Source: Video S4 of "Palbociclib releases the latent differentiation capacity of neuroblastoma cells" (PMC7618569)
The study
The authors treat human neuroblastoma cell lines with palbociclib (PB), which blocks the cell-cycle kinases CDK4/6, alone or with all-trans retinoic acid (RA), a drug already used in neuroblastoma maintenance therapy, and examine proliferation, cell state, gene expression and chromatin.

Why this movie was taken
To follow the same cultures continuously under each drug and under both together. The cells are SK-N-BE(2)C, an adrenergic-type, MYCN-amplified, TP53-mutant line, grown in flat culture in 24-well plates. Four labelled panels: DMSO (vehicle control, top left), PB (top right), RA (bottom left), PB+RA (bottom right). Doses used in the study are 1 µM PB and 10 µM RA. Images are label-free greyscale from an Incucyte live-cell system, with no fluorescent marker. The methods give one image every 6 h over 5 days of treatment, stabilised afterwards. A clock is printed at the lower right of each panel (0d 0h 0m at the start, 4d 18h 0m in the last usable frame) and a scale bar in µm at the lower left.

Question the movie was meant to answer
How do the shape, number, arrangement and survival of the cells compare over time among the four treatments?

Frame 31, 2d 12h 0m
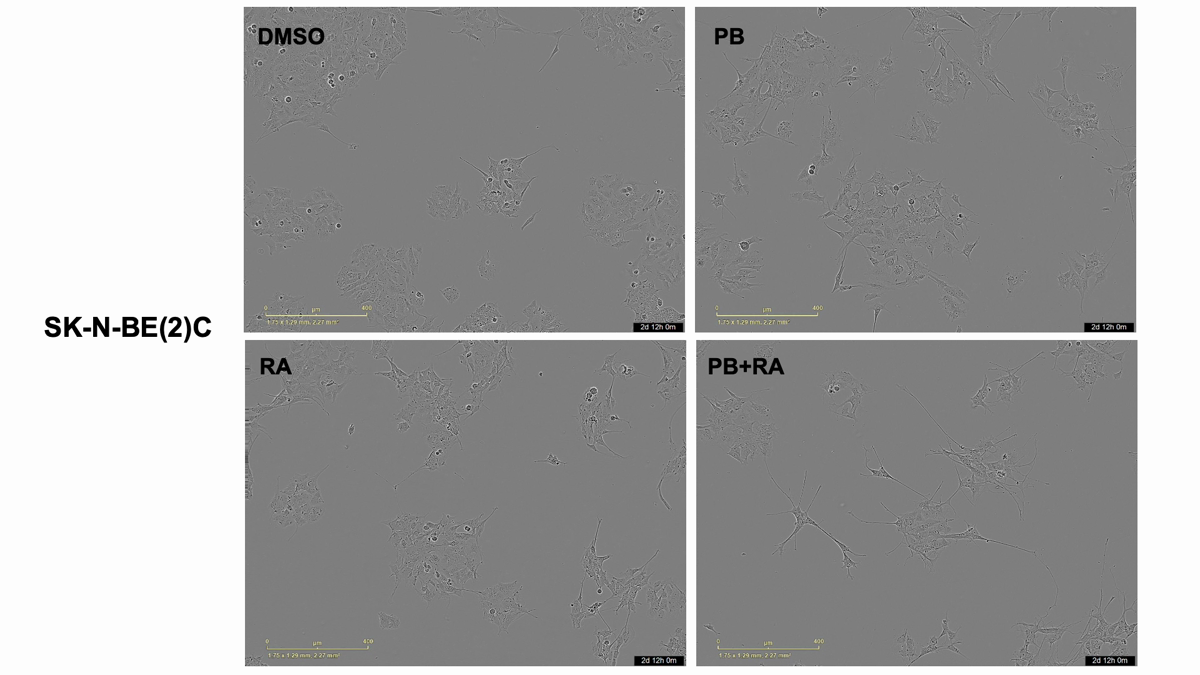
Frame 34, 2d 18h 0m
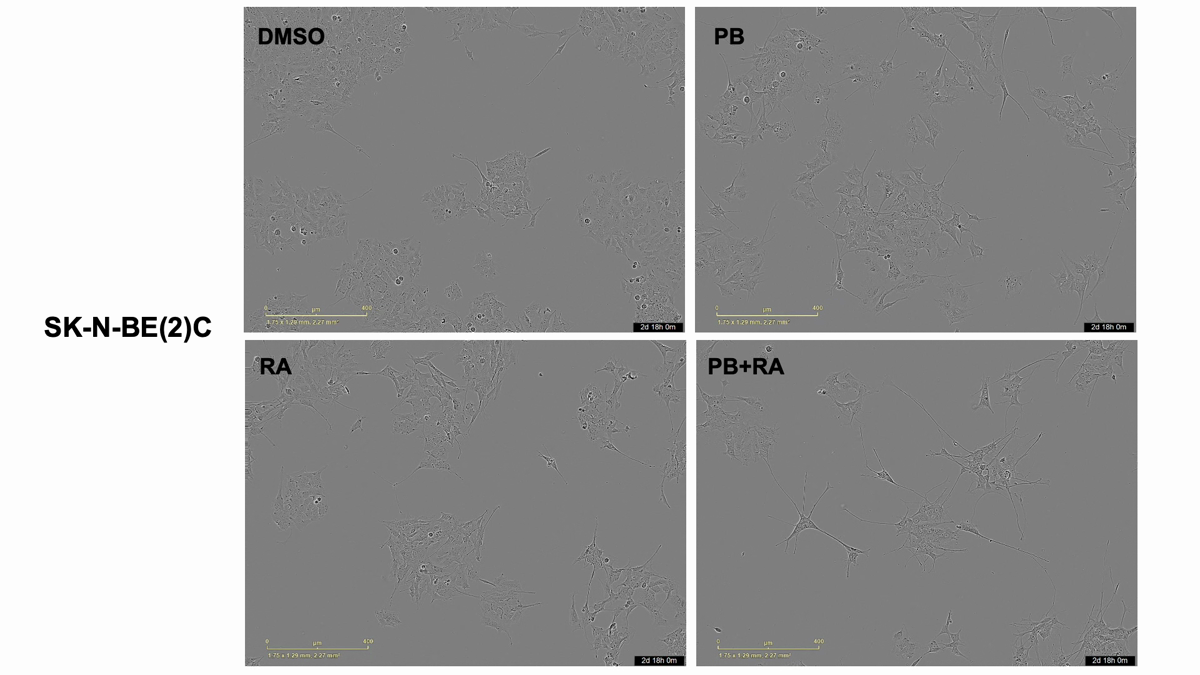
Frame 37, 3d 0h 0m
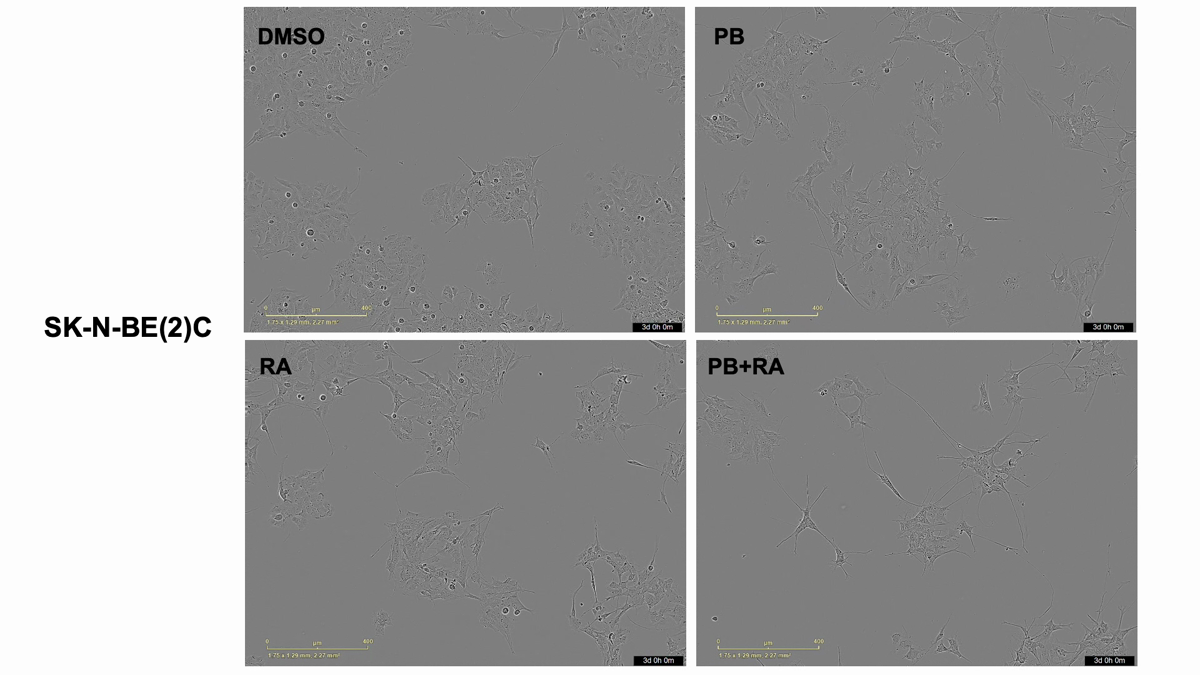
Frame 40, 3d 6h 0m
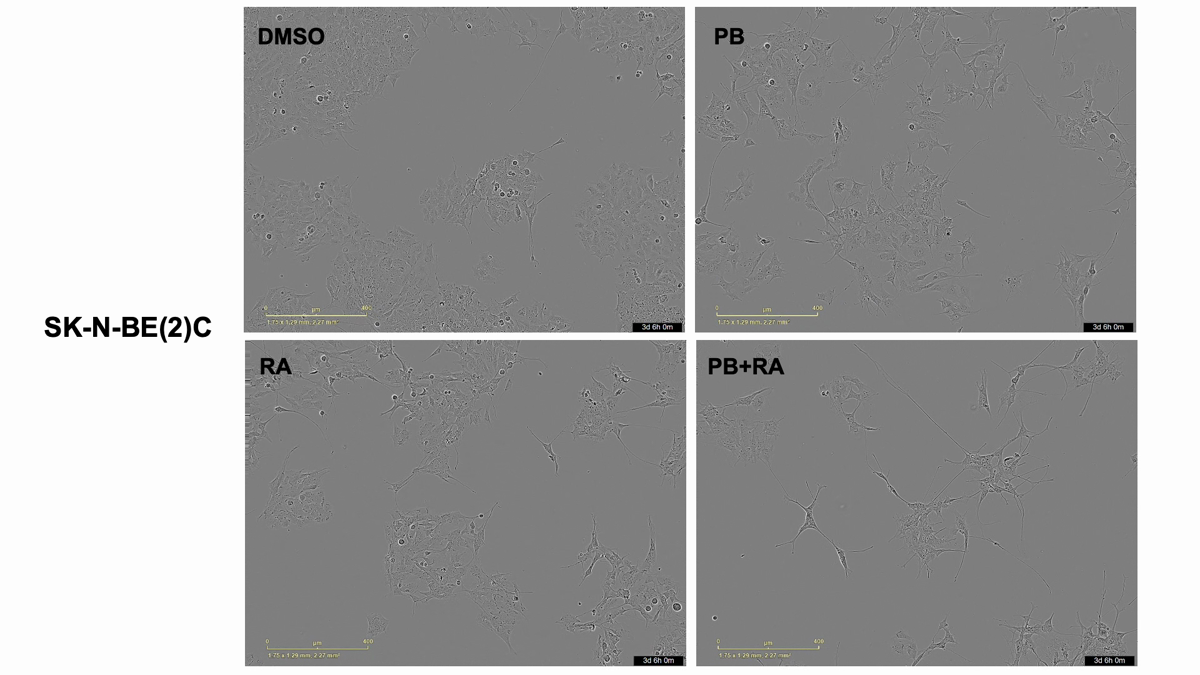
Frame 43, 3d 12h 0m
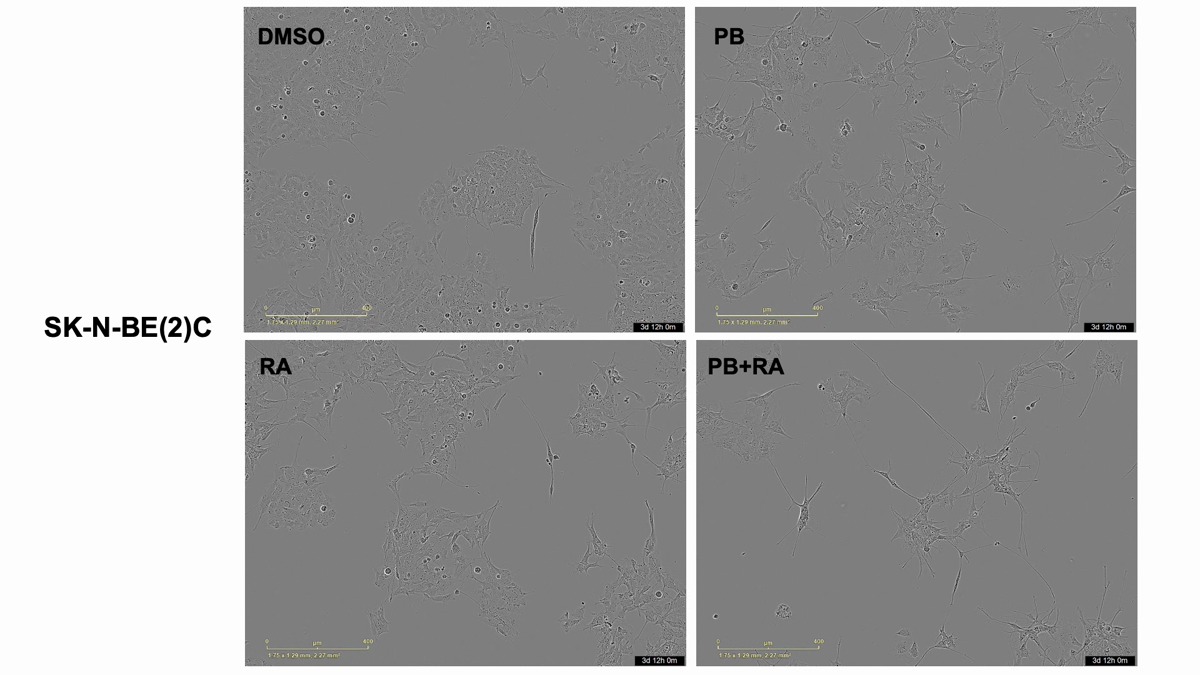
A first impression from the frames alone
A process bridge holds for about a day, then both it and its partner group vanish within one interval as the star becomes a dense, stable body. Seen: the bridge forms by 2d 6h and stays taut, and the partner is drawn into a spindle along its axis. By 3d 12h bridge and partner are gone and the star is a compact, elongated body that keeps its radial processes afterwards. Inference: tension may build through the neurite bundle until the far group's adhesion fails and it is hauled in, a two-phase hold-then-collapse resembling ganglion-like aggregation. The long hold and abrupt resolution suggest a threshold rather than steady shortening. Detachment and loss of the partner would look similar at 6 h sampling.

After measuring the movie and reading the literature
A tethered cell group vanishes; probably came loose
In drug-treated neuroblastoma cells, one small group tethered to a star-shaped group for about a day vanished between two images, and a loose rounded clump of similar size appeared nearby in the next image, so it may have come loose rather than been reeled in, but this single event cannot settle it.

The test that would decide this, following the partner's nuclei or imaging every few minutes, cannot be run: the movie is unlabelled and images are 6 h apart. What follows concerns one event.

Seen. In the PB+RA panel a star-shaped group is joined to a smaller group in five successive images, 2d 6h to 3d 6h, at 198-229 um with little shortening. At 3d 12h bridge and partner are gone and the star is compact. 'Abrupt' means only 'within 6 h'. Dust marks exclude drift or a splice.

The first reader proposed that the partner was hauled in. The same image contains something not mentioned: a rounded, granular clump about 70 um wide on previously empty substrate 310 um from the vacated site, gone 6 h later. The partner is the only body of its size class the screen lost in that panel (1 of 1), and the clump appears in the same interval. The star's centroid shifts about 28 um away from the partner. In a visible merger used as control, summed contrast is conserved (10,203 to 10,034); the star gained only 5-29% of what the partner would add.

Against my reading. Two of three isolated loose clumps in this panel have no detected source, giving about a 14% chance of coincidence. Partner and clump have equal area at one threshold (276 and 275 px) but 381 and 299 at another, and an earlier clump fits nearly as well. The star's area changes by -7%, +17% or +6% depending on threshold, and it is up to 36% larger 6-12 h later. The star later loses a third of its contrast merely by compacting, so absorption with compaction could be hidden.

Inference. Detachment is the leading account at 55%, absorption 28%, the rest migration or death. Cause, viability and tension are untested. A threshold is not supported: the same star holds a second bridge for 48 h without loss of either end.

Other movies. All five were screened and three panels viewed as series; no clear repeat was noticed, which is weak evidence at this sampling.

Print. The paper reports clustering and negligible death and reduced adherence for IMR-32 in PB+RA, not this event. Neurite-tension clustering (PMC3222678) and rounding upon lost adhesion (PMC10165398) are established. What remains is one ambiguous example, useful mainly as a caution against reading disappearance as aggregation.

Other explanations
1. Haul-in into the star (about 28%). For: denser phase-bright star at 43; area and contrast gain of up to 17-18% at one setting and up to 36% by 46-49; contrast can fall on compaction. Against: gain is 5-29% of that expected from the flat-merge control (n = 1 merger), centroid shift is away from the partner, clump otherwise unexplained. Not excluded.
2. Crawled away and joined another group (about 9%). For: spindle cells travel far in 6 h; many screen hits are migration. Against: a multi-cell body; no new attached body of that size was noticed near by at 43.
3. Death, with or without later detachment (about 8%). For: granular clump. Against: no debris field; the paper reports negligible death. No viability marker.
4. Artefact or splice: rejected; fixed dust moves about 1 px and neighbours evolve continuously.
Threshold in tension: untestable at 6 h; any detachment looks like one step. 1 of 2 bridges of this star ended in loss, the other lasted 48 h, so no common hold time is shown.

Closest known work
Nearest for the first reader's mechanism: PMC3222678 (opened, passages): rat hippocampal neurons; straight neurite bundles under inferred tension drag clusters together, followed by time-lapse. Same: straight bridge between two cell groups; differs: cell type, and merging is documented there, not here.
Nearest for the lead: PMC10165398 (opened, passages): HeLa cells round up after partial loss of adhesion and leave retraction fibres; differs: single cells, enzyme-induced.
PMC7618569 (source, passages opened): clustering; reduced adherence in IMR-32 PB+RA.
PMC12676116 (opened, passages): IMR-32 clusters connected by neurites; no bridge dynamics in passages read.
PMC12553970 (opened, passages): CDK4/6 inhibitors with RA in SK-N-BE(2)C, live imaging; no such event in passages read.
PMC7490296 (abstract only): neuronal migration forces.
Left as new: only one unreplicated example in SK-N-BE(2)C under PB+RA, of unresolved outcome.

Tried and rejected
Drift/splice check on fixed dust: not an artefact. Exact size identity of partner and clump: withdrawn after two other thresholds and because the frame-16 clump is nearly as good a match. 'Star gains no area': withdrawn, sign depends on threshold. Contrast budget as proof: withdrawn, since compaction of the star loses contrast; kept as weak evidence with a one-merger control. Contrast of the frame-46 look-alike: contaminated by neighbours, so its identity with the frame-43 clump is not shown. Vanishing-body screen in six movies: finds the partner, but many hits are migration and it cannot give a detachment rate. First run of that screen returned nothing. Three other candidates viewed: none a clear haul-in.

